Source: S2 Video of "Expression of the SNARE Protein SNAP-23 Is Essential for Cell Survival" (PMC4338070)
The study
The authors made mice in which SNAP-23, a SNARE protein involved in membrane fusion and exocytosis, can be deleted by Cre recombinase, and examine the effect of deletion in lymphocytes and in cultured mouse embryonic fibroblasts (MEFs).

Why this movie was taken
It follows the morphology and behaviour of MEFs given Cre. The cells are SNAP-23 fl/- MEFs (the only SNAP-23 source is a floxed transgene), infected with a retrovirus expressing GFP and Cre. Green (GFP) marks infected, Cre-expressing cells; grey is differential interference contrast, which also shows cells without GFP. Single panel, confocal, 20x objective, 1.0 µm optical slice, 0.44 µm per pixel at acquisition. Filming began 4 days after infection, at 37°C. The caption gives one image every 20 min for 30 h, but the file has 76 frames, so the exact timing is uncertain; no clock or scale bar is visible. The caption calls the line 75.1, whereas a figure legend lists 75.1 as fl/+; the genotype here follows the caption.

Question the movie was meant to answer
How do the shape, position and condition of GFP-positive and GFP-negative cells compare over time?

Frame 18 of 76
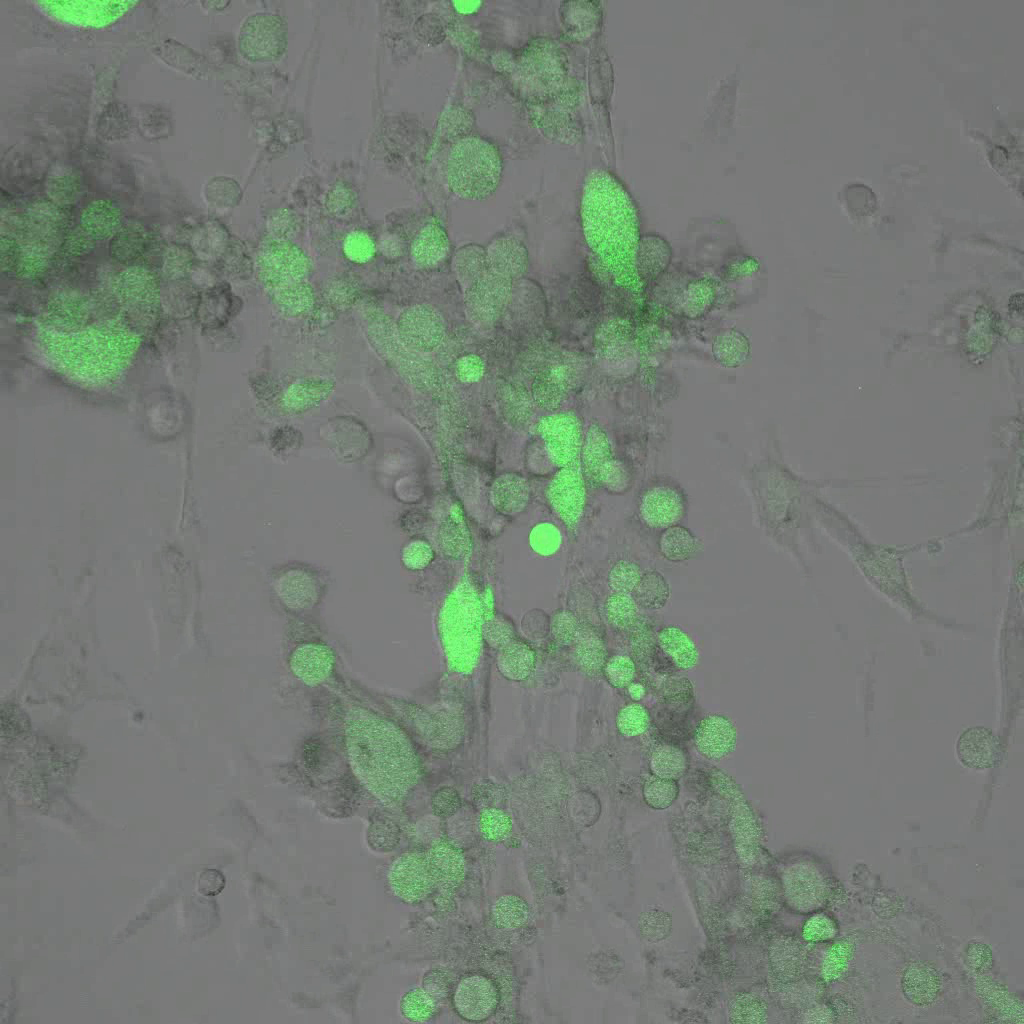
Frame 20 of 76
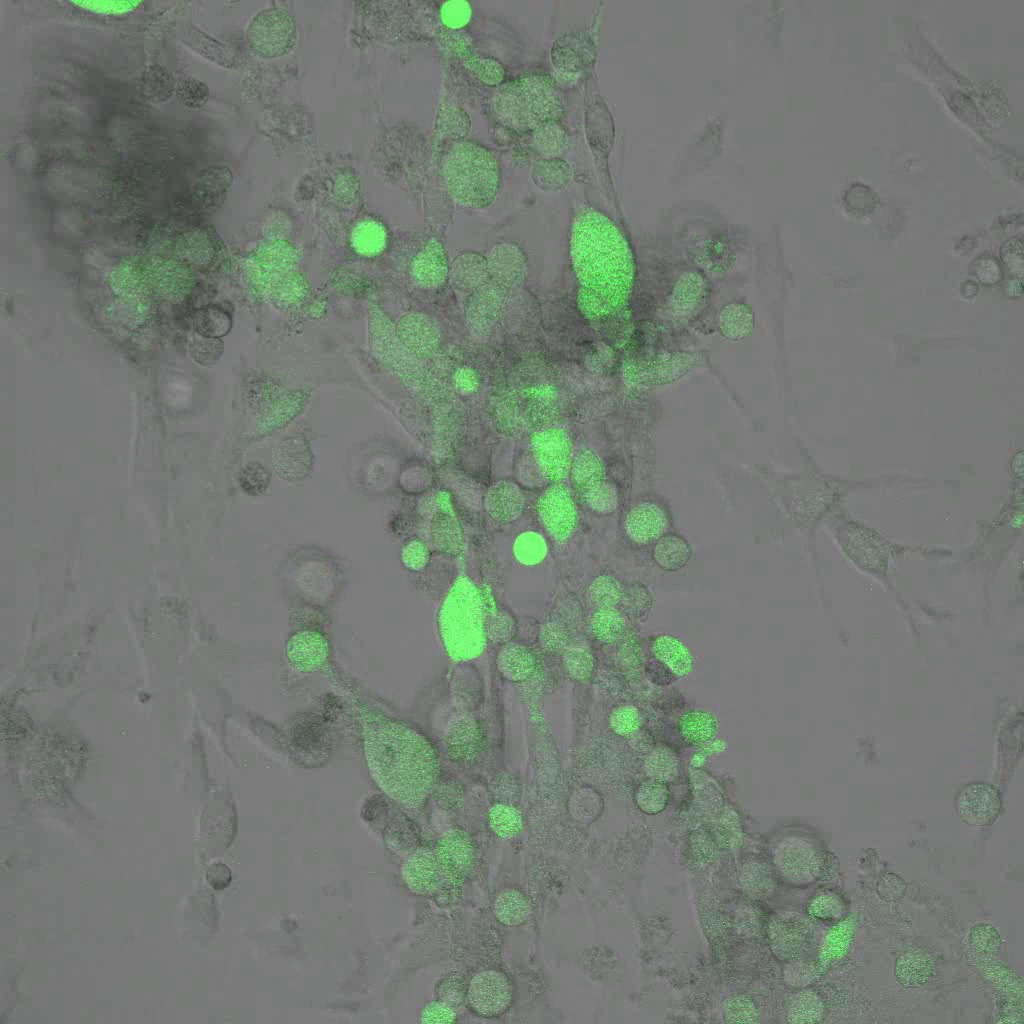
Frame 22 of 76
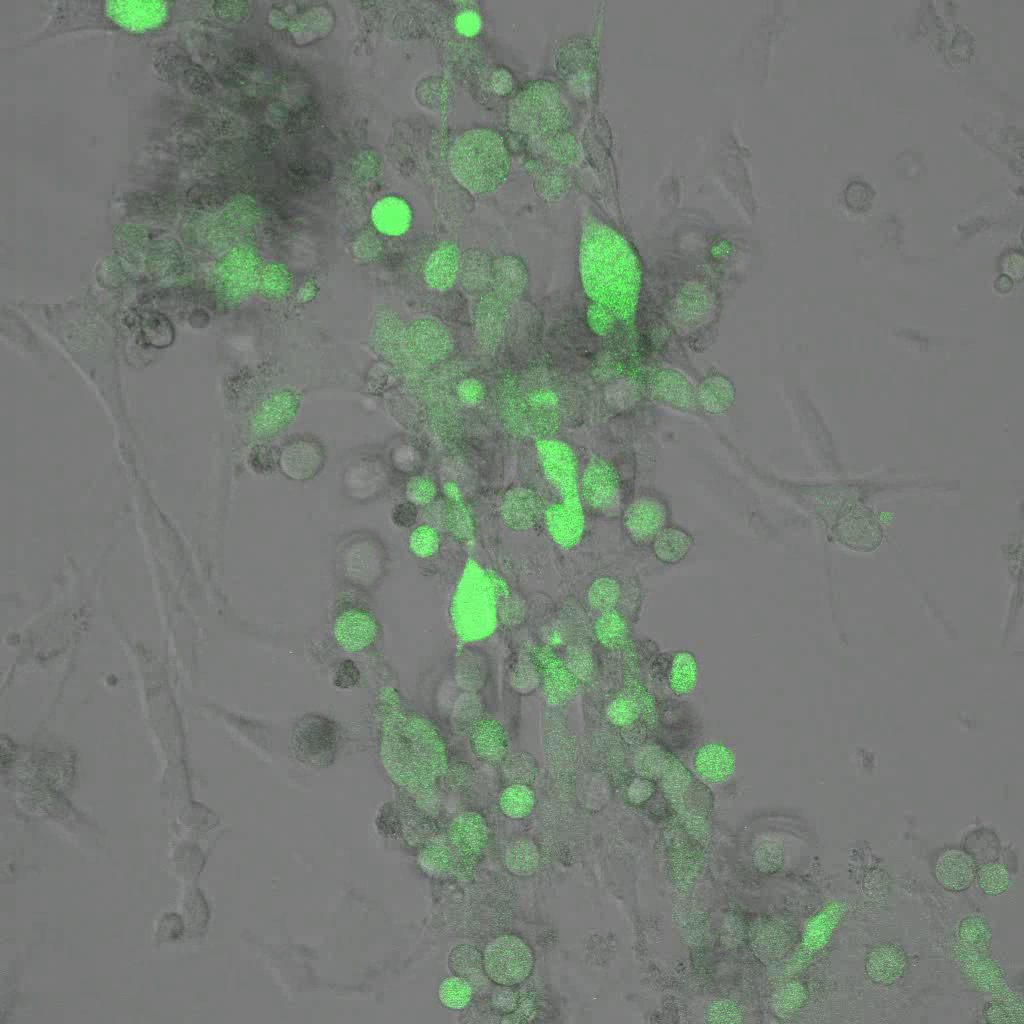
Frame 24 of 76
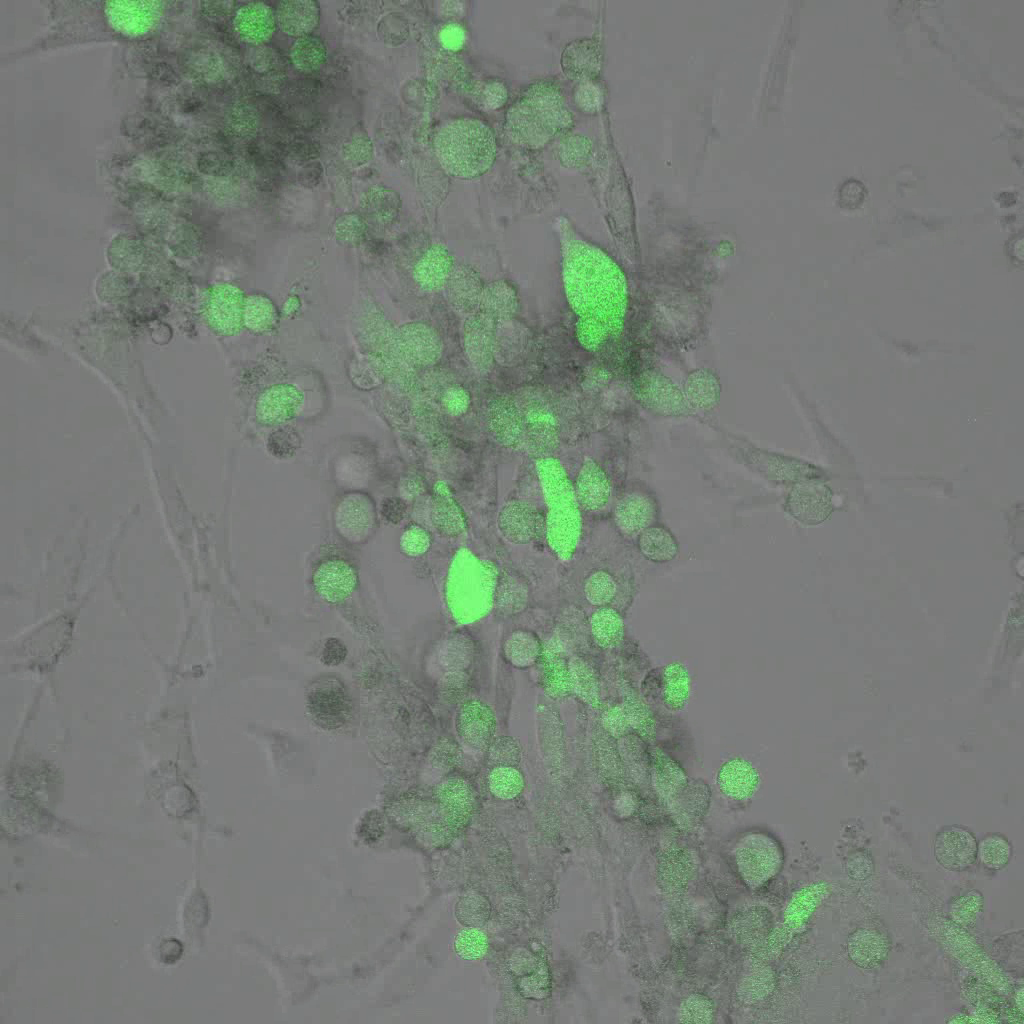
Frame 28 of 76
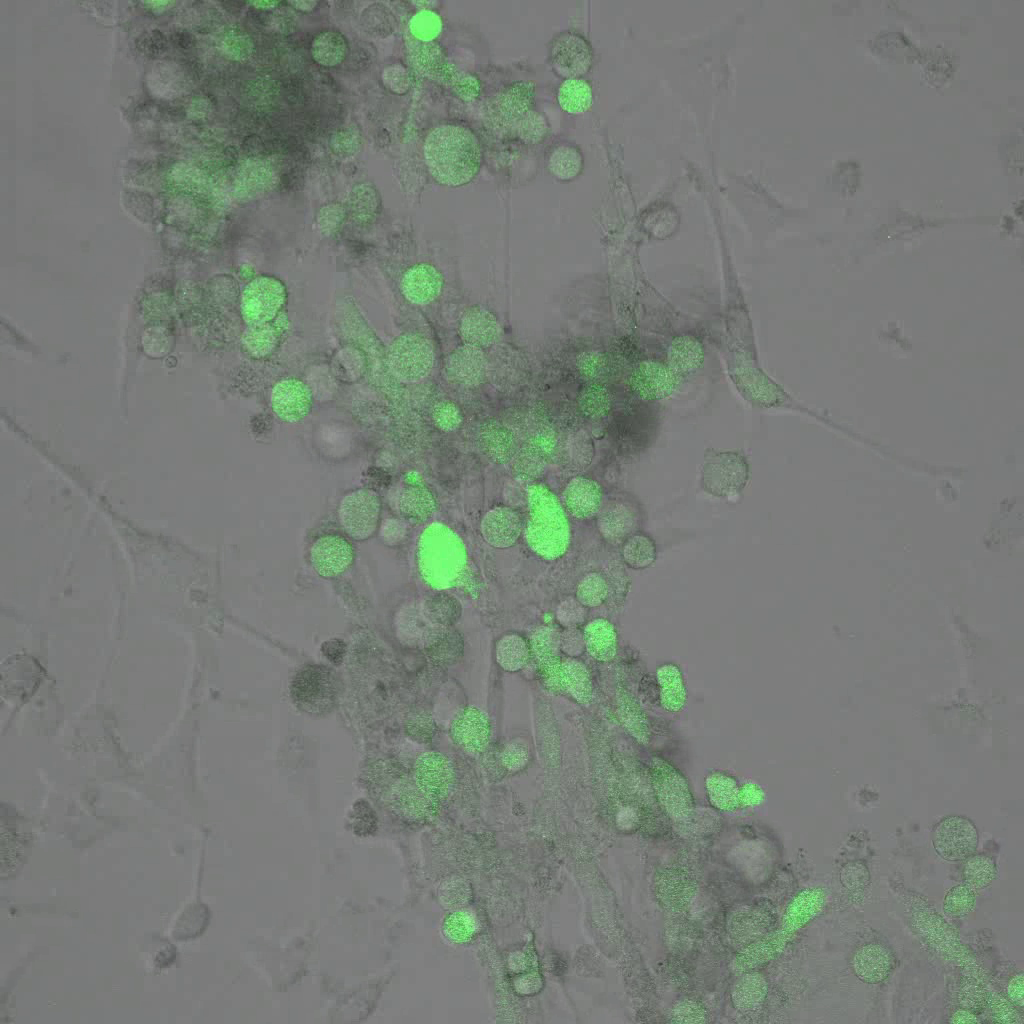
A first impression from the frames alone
Detached cells behave as a cohesive, contracting tissue: it lifts, splits into two masses, then fuses and shortens (dewetting-like). Seen: the left-margin group lifts and moves inward. The strand thins into a bridge between two masses by frames 43-50, the lower-right anchors give way by frame 56, and the masses rejoin by about frames 58-64 and keep shortening to frame 76. Established: cohesive cell sheets can dewet from a surface when contractility and cell-cell adhesion outweigh matrix adhesion. Inference: SNAP-23 loss may remove matrix adhesion earlier than cadherin contacts or myosin force, so the culture fails collectively. The background asks about single-cell shape and does not explain this behaviour.

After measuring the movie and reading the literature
Dying fibroblasts bunch up and shrink together
In both movies of fibroblasts given Cre to delete SNAP-23 (2 of 2), rounded cells that have probably begun to die gather into thick clumps over about a day, which was not seen in four control movies (0 of 4); what pulls them together is untested.

What cannot be said comes first. No movie tests force, adhesion or another kind of cell death, and I did not run the strain tracker on the controls. The cause of this behaviour, and any specific role of SNAP-23 in it, is therefore open.

What is seen: in 2 of 2 movies of fl/- fibroblasts given Cre, rounded cells gather into thick clumps; in 0 of 4 control movies do they. In S2 the textured footprint falls from about 113,000 to 40,000 um2, partly because material leaves the field, while thick, dark area grows about eightfold with a dip at frame 38. Tracked cells already converge over frames 1-11 (about 8-10%, n=39), so gathering starts before frame 18. Later fits are weak or include zero. S1 strains have mixed signs, and its dark area only doubles.

The left group lifts at frames 18-22. The strand necks, and whether it 'splits' depends on the threshold: at the loosest it is 7-12 um wide at frames 42-44 and zero at 48-50, though threads remain visible by eye. From frame 58 to 76 one cell pair across the two masses closes from 200 to about 69 um, while one pair inside the lower mass stays about 35 um apart (end values by eye). Area over frames 46-76 rises and then falls. So 'necks, then is drawn back together' is supported in one movie; 'keeps contracting' as a uniform tissue is not. S1 does not repeat the neck-and-rejoin sequence.

Rigid drift cannot make the landmark pair converge, and sampled background shifts are small.

The one bridge contains spindle-shaped, weakly green or negative cells, but the measured box includes empty background, so their Cre status is unknown. My inference is that dying cells stay stuck together while tension in still-spread fibroblasts and matrix gathers them. The first reader's sequence, matrix adhesion lost before cadherin or myosin, cannot be judged: many cells are rounded at frame 1. SNAP23 complexes do help deliver integrins.

The authors already report clumping in these two movies and suggest released DNA; Fig 6 and S1 Fig do not show clump motion. Dense fibroblast layers are known to peel and contract, robustly to cytoskeletal drugs, which weakens the proposed myosin test. Dying MEFs are known to detach partly by actomyosin contraction. What remains new is a description of the motion in this culture: an ordinary kind of event in a new setting.

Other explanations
1) First reader's model, loss of matrix adhesion before cadherin and myosin, active dewetting by knockout cells: about 18%. For: inhibiting the SNAP23 complex impedes integrin delivery and spreading (PMC2925818); cells stay cohesive. Against: many cells already rounded at frame 1, so the order is not filmed; no adhesion or cadherin marker.
2) Authors' view, apoptotic clumping through released DNA: about 15% as sole cause, possibly the glue. For: debris; high Annexin V in Fig 6E. Against: stickiness alone does not explain convergence along threads; not tested with DNase.
3) Actomyosin contraction of dying cells, not specific to SNAP-23: about 8% alone. For: contraction contributes to detachment of doxorubicin-treated MEFs (PMC3942480). Untested: no other kind of death filmed.
4) Drift, flow or field exit: about 4%. Field exit inflates area loss, but landmarks converge and sampled background shifts are small.

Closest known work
Nearest: PMC4338070 (source, passages opened), same movies, reports clumping; left over is the described motion (compaction, necking, convergence). PMC13274700 (passages opened): dense NIH-3T3 layers spontaneously detach and contract, most along the alignment axis, robust to cytoskeletal drugs; differs in that no cell death or SNAP-23 loss is involved. What is left as new is only that a similar gathering occurs in a SNAP-23-deleted, dying MEF culture. PMC2925818 (passages opened): SNAP23-syntaxin13-VAMP3 supports integrin delivery and spreading. PMC3942480 (passages opened): actomyosin contraction in doxorubicin-induced MEF detachment. PMC11378474 and PMC10483614 (abstracts only): epithelial dewetting review; cancer-cluster coalescence. Nine searches of open papers found no closer case; that is not proof of absence.

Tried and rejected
Speck-voting drift estimate: votes near noise. Blob strain fits after frame 31: too few tracks or intervals including zero. Automatic landmark tracking lost one or both landmarks after about frame 61, so frame 76 was read by eye. Rough-texture area does not compare fairly across confluent mock or bright S5/S6 fields, so dark area was used. First segmentation script failed on a format error. Stage drift as sole cause rejected. Earlier wording that the bridge is 'GFP-low cells' and 'never severed' narrowed: box average is diluted, and width reaches 0 at frames 48-50 at every threshold.

